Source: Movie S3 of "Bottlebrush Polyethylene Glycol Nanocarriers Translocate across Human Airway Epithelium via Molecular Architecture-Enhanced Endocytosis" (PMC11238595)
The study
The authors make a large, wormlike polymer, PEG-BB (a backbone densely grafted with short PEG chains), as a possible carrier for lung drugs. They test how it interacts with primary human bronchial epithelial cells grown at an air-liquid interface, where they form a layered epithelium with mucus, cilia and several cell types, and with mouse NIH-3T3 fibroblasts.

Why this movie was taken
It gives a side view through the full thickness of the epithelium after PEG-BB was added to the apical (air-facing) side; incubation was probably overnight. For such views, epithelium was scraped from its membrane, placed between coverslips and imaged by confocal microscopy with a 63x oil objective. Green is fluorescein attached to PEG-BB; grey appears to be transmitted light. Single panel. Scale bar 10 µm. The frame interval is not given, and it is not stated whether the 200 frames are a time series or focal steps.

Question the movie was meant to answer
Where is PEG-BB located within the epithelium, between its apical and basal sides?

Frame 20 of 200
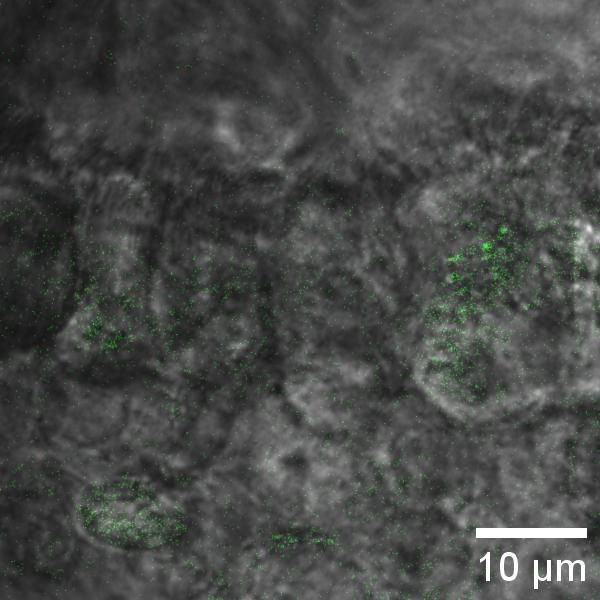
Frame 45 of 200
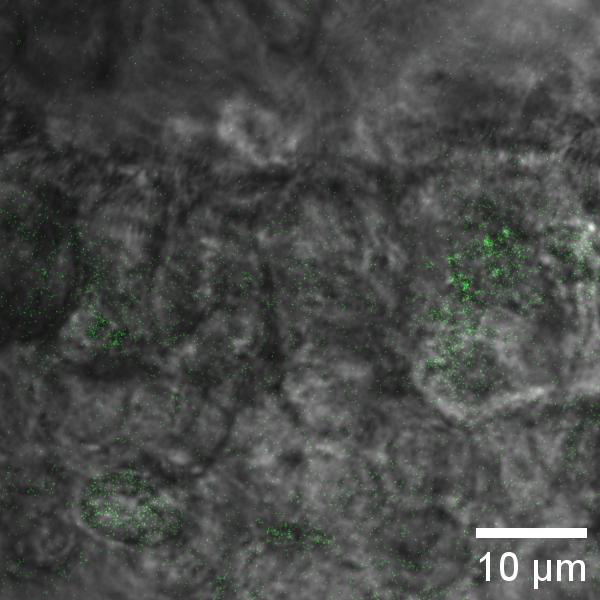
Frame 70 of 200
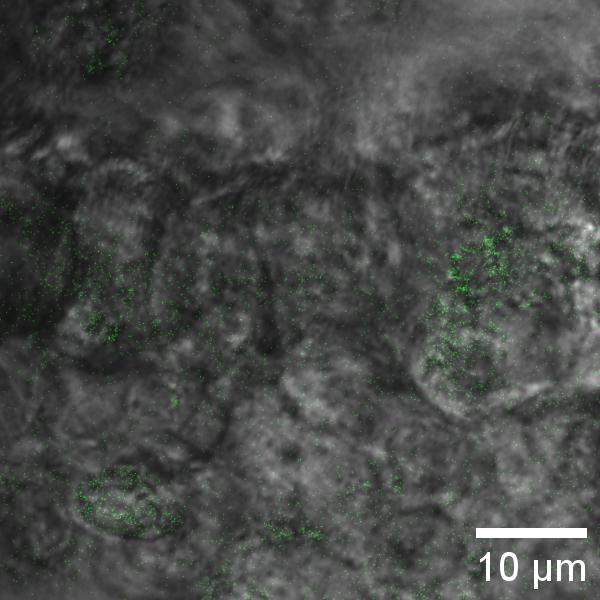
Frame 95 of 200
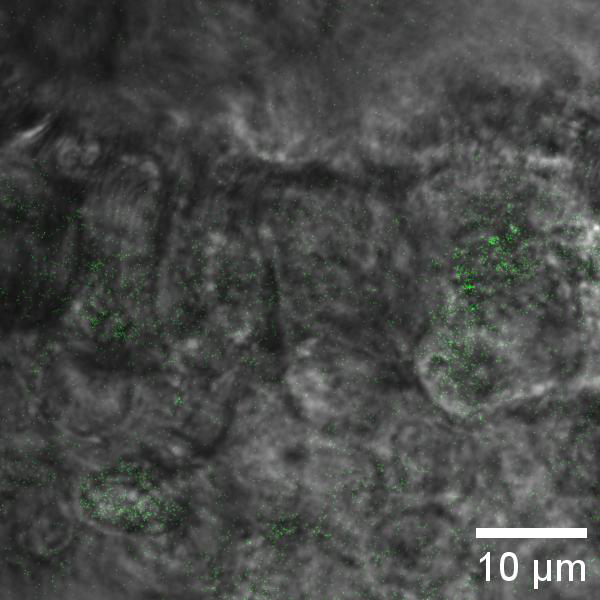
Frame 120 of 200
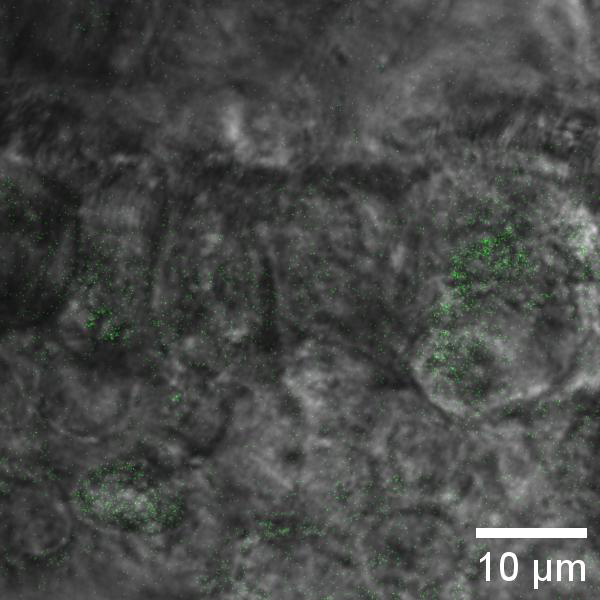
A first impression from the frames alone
The circulating PEG-BB-loaded body keeps a rhythm whose pace drifts. Using the sightings in the notes, the mean return interval is about 5.1 frames (2 to 43), 3.9 (43 to 70), 4.5 (78 to 128), 4.1 (128 to 157) and 4.7 (157 to 199). The object therefore holds one orbit or swing while its speed changes slowly. Human bronchial cultures can drive rotating flows by ciliary alignment. The drift could report changing ciliary drive, load or tether tension on a scale of tens of frames. Sampling is close to the cycle length, so an aliased faster rotation is possible.

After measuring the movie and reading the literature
Glowing clump returns about every three seconds
Above living airway cells in one movie, a loose, roughly cell-sized clump carrying the fluorescent polymer appears 45 times, about every three seconds, with a pace that wanders between about 2.7 and 3.5 seconds for reasons the movie cannot show.

First, what could not be shown. Ciliary drive needs a measured beat, which 0.690 s per frame cannot give. Ruling out a one-turn alias needs faster imaging. A test of whether the 45 sightings are one body came out weak: over all pairs their green texture matches no better than mirrored images or another cell, although an attached cell passes the same test. And smooth drift is significant only with some timing choices (p 0.0008 to 0.36).

What is seen is simpler. In the fluid above the left cilia, a granular green-speckled body appears 45 times in frames 2 to 199, with 44 intervals of 3 to 6 frames and none skipped. The mean is 4.48 frames, or 3.1 s from the capture interval in the supplement, which also settles that this is a time series. In 19 of the 20 visits that span two frames it moves down and left. Grey texture rises with the green, so this is a body and not noise. Tissue shift is uncorrelated with it, so focus or stage shaking is unlikely.

The pace is not constant. The five window means reproduce the first reader's values, a detection-free Fourier fit ranges from 2.7 to 3.5 s, and a fixed period with rounding cannot give the 3.6-frame timing excursion. Whether this is smooth drift or accumulated random pacing is open.

The likeliest biology is a loose cell or small clump, freed by enzyme and scraping and carrying PEG-BB, moved by nearby or its own cilia. Neighbouring visits resemble each other more than distant ones, and green per visit is stable, which fits one slowly reorienting body but does not exclude several. The cause of the uneven pace is untested: tissue drift with an early jump, contacts and ciliary changes all remain. The ciliary proxy went the wrong way for a simple drive account.

The other three movies cannot test it; S2 warns that attached cells can show similar frame frequencies. The paper uses S3 only to place PEG-BB; Figures 1 to 3, S6 and S7 do not show the motion. Cilia-driven circular flow down to 10 um and spinning ciliated spheroids are published. What is left is the timing of one body in one movie: confirmed, but of modest interest.

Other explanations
(1) Several bodies in a stream: for, the overall texture match is no better than mirrored images or another cell, and another particle and a late green patch pass further right; against, regular returns, stable green and better match between neighbouring visits; 0.17. (2) Independent cycle-to-cycle jitter instead of smooth drift: p from 0.0008 to 0.36 depending on timing and threshold; 0.4. (3) Aliasing: no decisive test possible with one scan per 0.69 s. Beat-rate rocking (about 0.1 s) is argued against by scan time: the top 110 of 600 lines take about 0.13 s, so the body should appear in every frame, yet it is absent for about 3 in 4.5 (inference). A one-turn alias (about 0.56 or 0.89 s) remains possible. A nearby particle moves only 10 to 23 px/frame over frames 102 to 105, but its apparent position jumps about 77 px at frame 106, so slow local flow is weak support; 0.12. S2 has narrow peaks at 0.15 to 0.23 cycles/frame in attached cells, probably aliased beating: a rhythm at this frame frequency alone is no evidence of an orbit. (4) Stage or focus vibration: no matching rhythm in tissue brightness or intracellular green, y-shift power weakly raised but uncorrelated; 0.03. (5) Constant pace plus frame rounding: rejected.

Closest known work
Nearest opened: PMC5799192, human bronchial cultures with cilia-driven circular bead and mucus flow from about 10 um to 6 mm. Same: tissue, scale at the lower end, circular flow. Differs: angular velocity described as constant for large swirls; no single clump timed turn by turn in the passages read. PMC5364668 (opened): healthy nasal spheroids spin on their own axes by cilia; larger aggregates, no turn-by-turn pace. PMC4720023 (opened): beat about 8 to 10 Hz, bead flow about 7 to 10 um/s, same order as 4.8 um/s here. PMC9089294 and PMC12743103 (opened): beating or motile organoids, no pace drift in passages found. PMC9356180 (rotating apical-out organoids for cilia motility): title seen only as a citation in a check, could not be opened; rotation as a readout is probably already in print. Left as new: only the turn-by-turn timing of one clump over 44 intervals, with an uneven pace of unknown cause.

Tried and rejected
Texture identity of the body over all pairs: failed, equal to mirrored control, while the positive control worked. Smooth drift: failed significance with whole-frame timing and at three of seven thresholds; at 0.5 and 0.6 a lost visit and at 0.25 extra detections contribute. Shared rhythm in tissue brightness, cilia strips or other lumen patches: none clear. Interval against clump position or brightness: r = -0.20, 0.04, 0.29. Ciliary-strip change against local period: r = 0.41 after heavy smoothing, few independent points and opposite to a simple more-drive-faster-turn account. Polynomial timing fits keep improving to degree 7, so no simple trend. Nearby particle as flow tracer: only frames 102 to 105 usable. The 'two-frame events' column printed in a check is a miscount and is not used.

